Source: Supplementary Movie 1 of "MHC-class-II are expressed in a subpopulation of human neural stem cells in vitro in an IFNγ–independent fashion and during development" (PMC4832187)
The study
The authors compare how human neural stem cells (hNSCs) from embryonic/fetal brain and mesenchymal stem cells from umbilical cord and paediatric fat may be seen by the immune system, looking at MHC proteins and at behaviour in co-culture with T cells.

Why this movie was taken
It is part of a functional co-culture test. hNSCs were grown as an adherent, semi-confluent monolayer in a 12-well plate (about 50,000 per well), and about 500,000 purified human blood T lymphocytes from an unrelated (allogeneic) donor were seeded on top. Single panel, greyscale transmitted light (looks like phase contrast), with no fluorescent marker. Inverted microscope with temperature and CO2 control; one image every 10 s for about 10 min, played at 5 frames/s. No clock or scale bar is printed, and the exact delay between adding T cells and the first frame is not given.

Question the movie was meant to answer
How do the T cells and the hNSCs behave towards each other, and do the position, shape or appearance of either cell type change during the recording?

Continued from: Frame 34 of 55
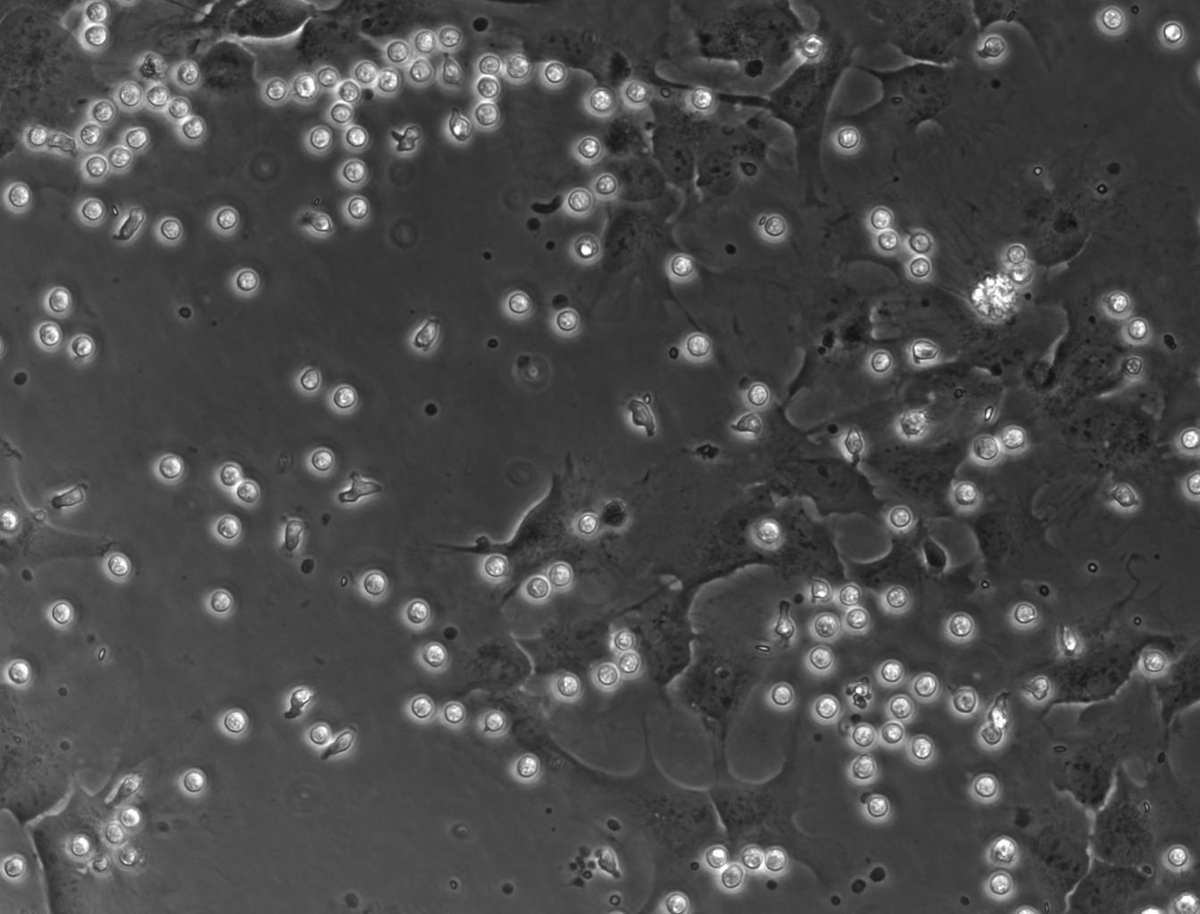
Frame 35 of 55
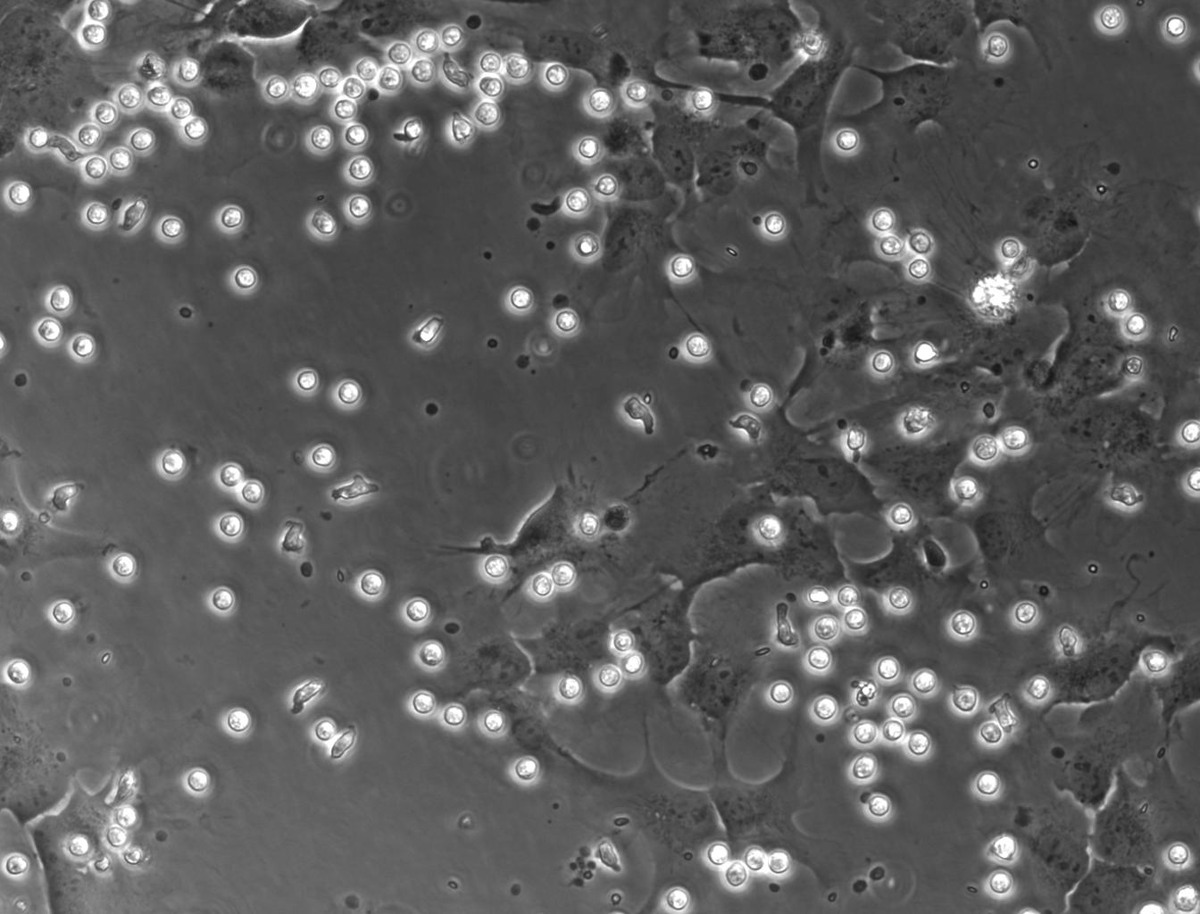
T cells are changing thickness as well as outline, so refractility here reports how rounded or spread a cell is. Within 10 s, one T cell over the monolayer and another in the group beside it gather into compact, brilliant bodies. Meanwhile, an elongated cell touching a round partner in that group loses its bright core and broadens into a flat, ragged-edged form. Opposite changes in neighbouring cells argue against a focus shift. They fit cortical myosin contraction in some cells and actin-led spreading in others, and the earlier compact cell that re-spread makes death an unnecessary explanation.

The T cell at the stem-cell margin loses its hook and becomes round, while its neighbour over the same stem cell shortens and widens, also dimming. Neither travels far. Rounding alone does not decide between loose contact and engagement, because T cells can be round in either state; what is missing is any sign of a lasting, polarised contact.

The stem cells keep their margins beneath and beside these T cells. The exception is the cell that withdrew its process: its far corner slips inward by about half a T-cell diameter, so its remaining adhesions are starting to fail.

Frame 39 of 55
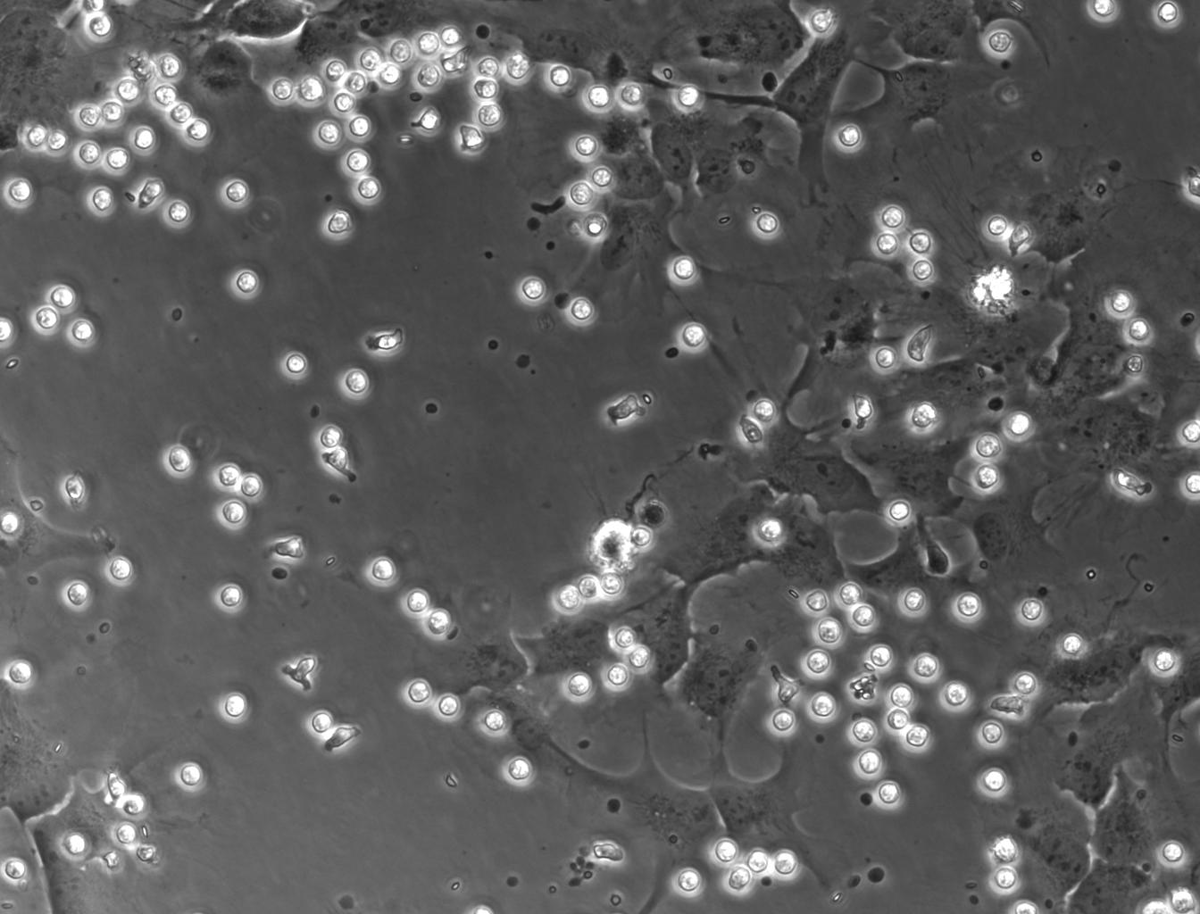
The stem cell that had been withdrawing its long process now loses its spread form altogether. Its broad edge first pulls inward and thickens. The anchoring thread then gives way, and within about 40 s the cell is a refractile, ragged ball, dragged some three T-cell diameters toward the neighbouring stem cells, with fine fibres left at its former edge. Successive adhesion failure under actomyosin tension would produce this elastic collapse.

Its rough surface suggests blebbing and possibly early death, and the speed makes ordinary mitotic rounding unlikely. It closely resembles the ragged clump present from the start, which also has fibres. T-cell attack is possible, but so are spontaneous detachment and prior damage. Neighbouring stem cells stay spread, though some margins between them are drawing in too, so a shared stress on the sheet cannot be ruled out.

Several round T cells are drawn in alongside the collapsing cell, one by about three diameters. They probably ride passively on its surface or fibres, which shows attachment rather than recruitment. Elsewhere, crawlers keep reshaping, and the compact T cell over the monolayer spreads again.

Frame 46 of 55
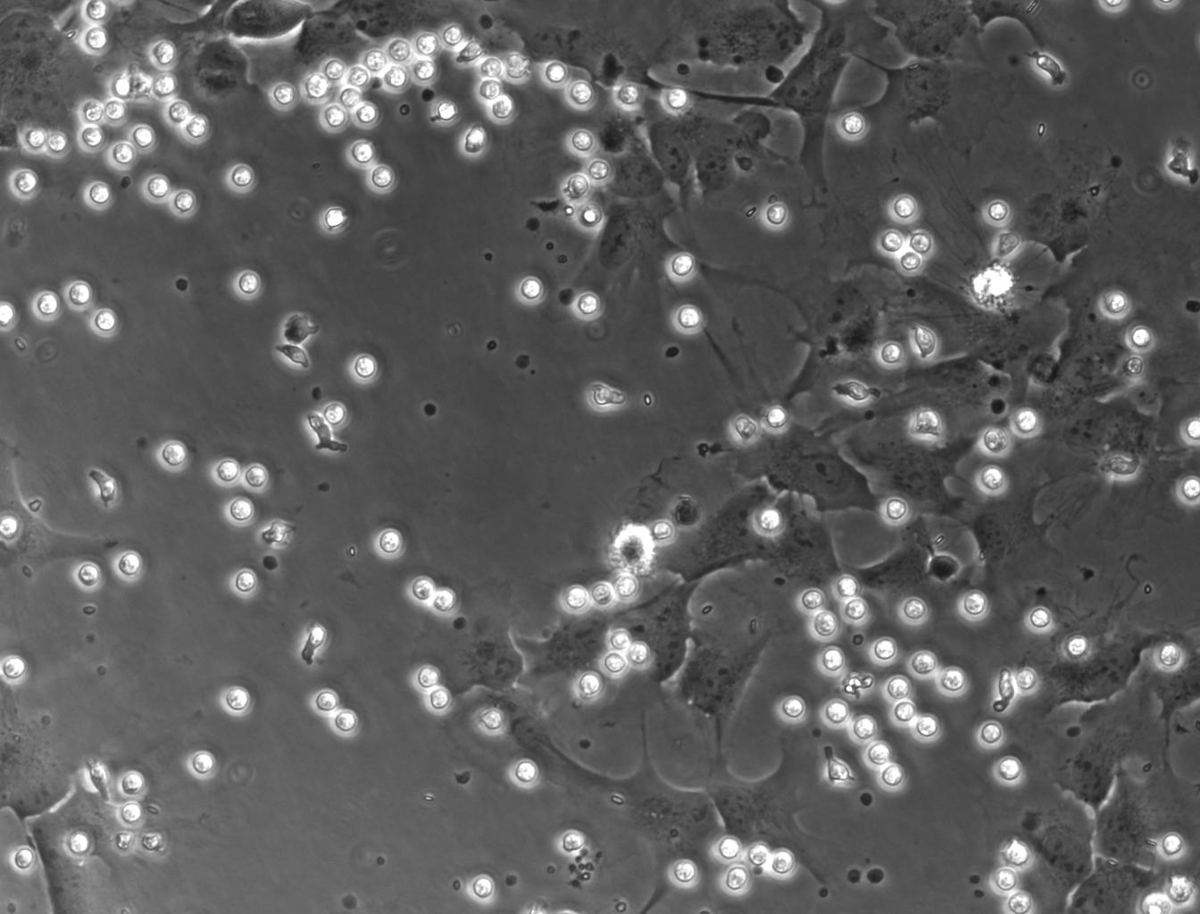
The collapsed stem cell has not recovered: over about 70 s it stays a ragged, refractile ball, in contrast to T cells that compact and re-spread within tens of seconds. That favours lasting loss of adhesion, possibly death, over a brief contraction. The round T cells beside it remain and show no obvious flattening or synapse-like spreading against it, supporting passive attachment. No second cell collapses, but others keep giving ground: one stem cell elsewhere in the sheet pulls a margin back by most of a T-cell diameter, and another loses the last of its forked side processes. The sheet is contracting in several places at once.

T-cell search continues. One crawler threads about four diameters through the round T cells beside the monolayer, so it is not held by those contacts. On bare plastic, another travels some three and a half diameters and comes to rest beside a T cell that has itself elongated. Over the stem cells, a few T cells broaden and dim almost in place. This may be firmer adhesion, but T cells off the monolayer flatten similarly, so recognition is unproven. Beside the older ragged clump, the small group of round T cells holds together.

In a gap between stem cells, a phase-dark teardrop draws in its tail and rounds up; it could be a flattened T cell or a retracting process.

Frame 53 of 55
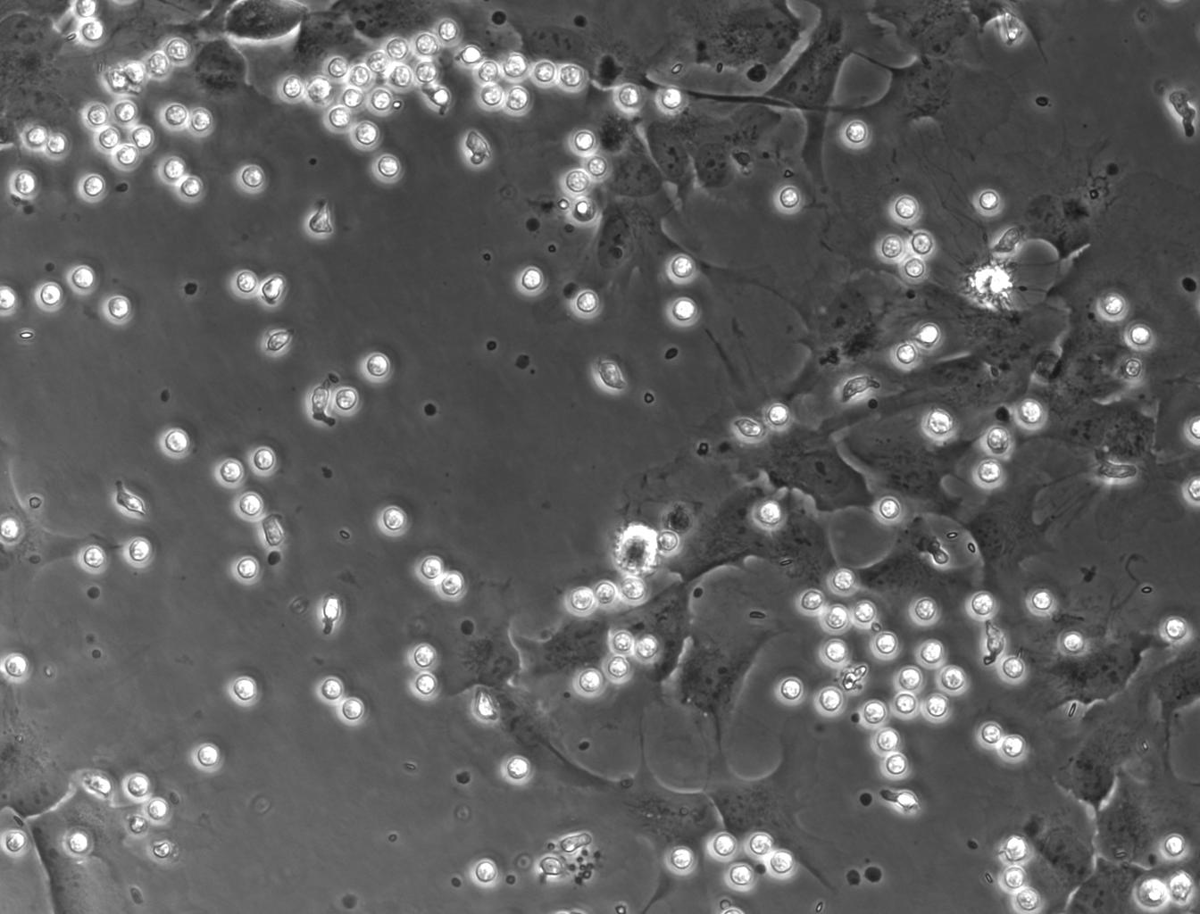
T-cell contact with the stem cells still looks provisional for the crawlers. Two T cells that had broadened over the monolayer round up almost in place, one within about 30 s, so that flattening was not durable spreading, although neither cell leaves. Another stays flattened on the sheet, and many round ones keep their places there while round cells on bare plastic drift, so longer engagement by some cells remains possible.

The phase-dark body in the gap between stem cells turns pale and granular, then extends into a lobed form about the size of a polarised T cell. I now favour a T cell over a retracting process; changing thickness or focal height could explain the lost darkness.

Search continues: a tailed T cell leaves the edge of the round group by nearly three diameters, repeatedly redrawing its tail, and one on bare plastic comes to touch a round T cell. Both fit cycles of actin protrusion and rear contraction without a shared target.

The collapsed stem cell stays ragged and does not re-spread. Its neighbours stay spread, but the gaps between them remain open and one margin still creeps back slowly, so the sheet has not regained the ground it lost. The cause is unresolved.

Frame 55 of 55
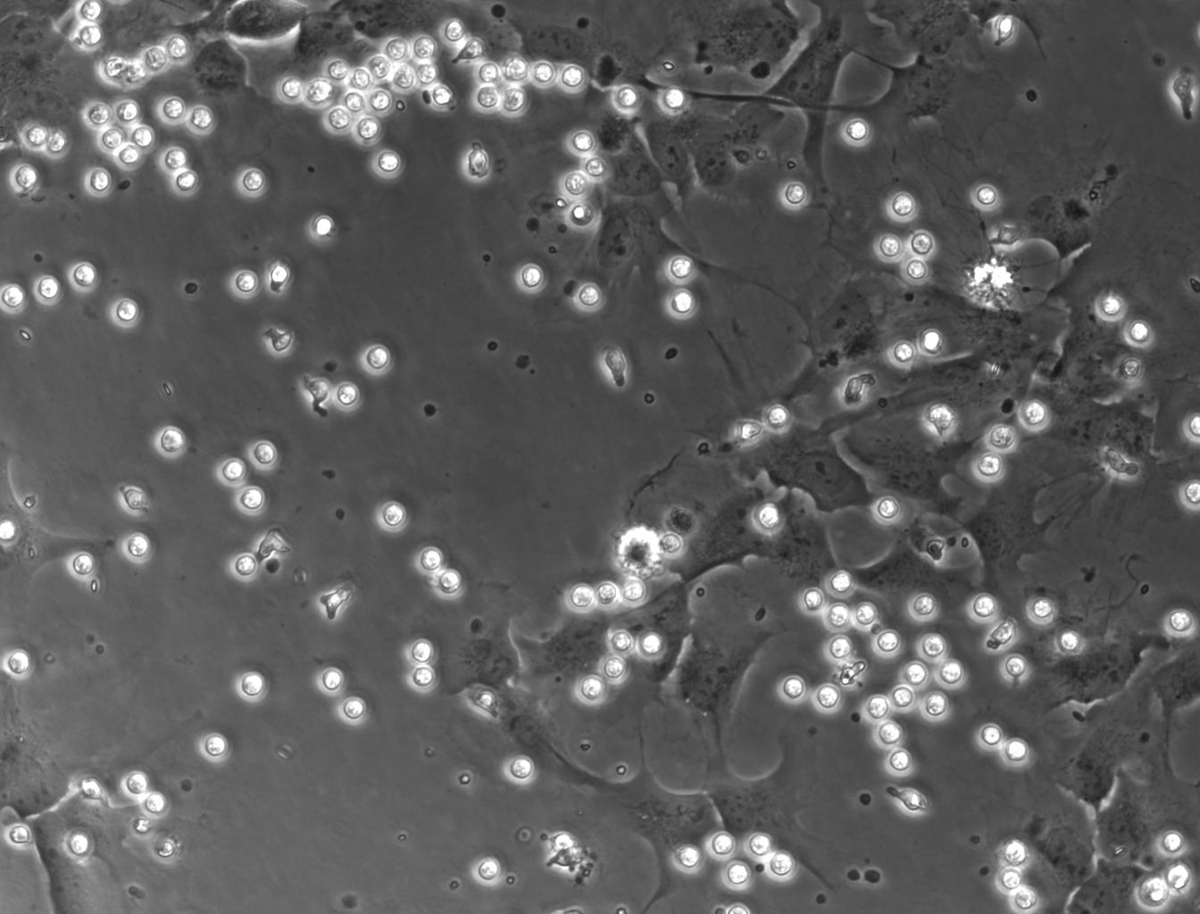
The T cells end the recording divided: crawlers still search, while many round cells over the stem cells stay where they are. Within 20 s on bare plastic, an irregular crawler contracts into a compact, refractile sphere while a compact one nearby spreads into a lobed form, so cortical contraction and actin-driven spreading keep alternating without stem-cell contact. Over the monolayer, one round T cell puts out a short point and an elongated one draws in almost in place; a flattened one stays put but becomes ragged-edged.

At least one T cell has held its place over a stem cell for the whole nine minutes. In allogeneic T-cell and dendritic-cell cultures, contacts beyond about 500 s marked productive encounters (PMC4855688), so recognition by such a cell is possible; simple stickiness would look the same.

The collapsed stem cell remains a ragged ball with round T cells beside it. Across the recording, several other stem cells drew in margins or released strands and gaps widened, although one patch kept its outlines despite overlying T cells. Loss of adhesion was therefore not confined to a single cell, and no T-cell cause is established. The movie shows no wave of killing, and cannot address the slower killing and proliferation that take hours to days.

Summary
T cells searched a stem-cell layer held in place by adhesions under contractile tension. A minority of T cells crawled by amoeboid motility, at up to about 25 µm/min if they are 7 µm wide. They rounded, stretched or flattened within 10–30 s, on bare plastic as well as on stem cells, probably by alternating actin protrusion and myosin contraction. Most T cells stayed round. Those on bare plastic drifted together by several cell diameters, while most over the stem cells moved about one, so the stem-cell surface holds them better.

The stem-cell sheet gradually lost cover. Gaps widened within the first minute; by about 2 min one cell had pulled back a margin, and just before 5 min another let a strand part. One long process crept inward from about 3 min and withdrew fast from 4 min. By 5 min 10 s only a thread remained, and by 6 min 20 s the whole cell had collapsed into a ragged ball, which persisted to the end. Some stem cells kept their outlines. This fits tension exceeding local adhesion, though its trigger is unknown.

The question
Both cell types change. T cells change position and shape (frames 8–19 and 33–35), and crawlers show no common attraction to stem cells, leaving or crossing them (19, 32). Contacts are not all brief: one T cell keeps its place over a stem cell from frame 1 to 55, and a small group gathers beside the ragged clump (24–38). Such holding could be recognition or mere stickiness. Stem cells retract in several places (11–13, 30–31), and one collapses (24–39).

The paper's other movies suggest that this is not how every stem-cell layer behaves. In the second neural stem-cell movie, cells stay spread for over 5 min, then one withdraws a tip within about a minute of a T cell settling on its other end, and later becomes a similar ball. Fat-derived stem cells under T cells largely keep their outlines, and nearly all their T cells stay round. This links stem-cell contraction to T-cell arrival in time, but without stem cells alone, autologous T cells or markers it does not prove cause. Activation, killing and proliferation may need hours to days.

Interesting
First, stem-cell collapse recurs. The ragged clump present at the start resembles the later collapsed cell, and a similar ball in the second movie appears to flatten again after several minutes, so collapse need not mean death. I am confident of the retractions, but unsure of a shared cause. Medium-only and low-light controls, caspase and membrane-integrity dyes, and ROCK inhibition would separate T-cell injury, stress and contractility.

Second, T cells polarise and round up repeatedly without touching neural stem cells, yet stay mostly round in the fat-derived stem-cell movie. Soluble factors from the neural cells could explain this, as could coating, donor or prior activation. The switching is clear; its cause is not. Actin imaging, CD69 staining, and T cells on coated plastic with or without stem-cell-conditioned medium would test this.

Third, round T cells stay over spread stem cells and beside the collapsed one. They may be bound to adhesion molecules, trapped, or engaged. I am confident that they hold their places, but not why. Gentle flow, LFA-1 blockade, MHC blockade, and calcium or synapse markers would distinguish trapping, adhesion and recognition.

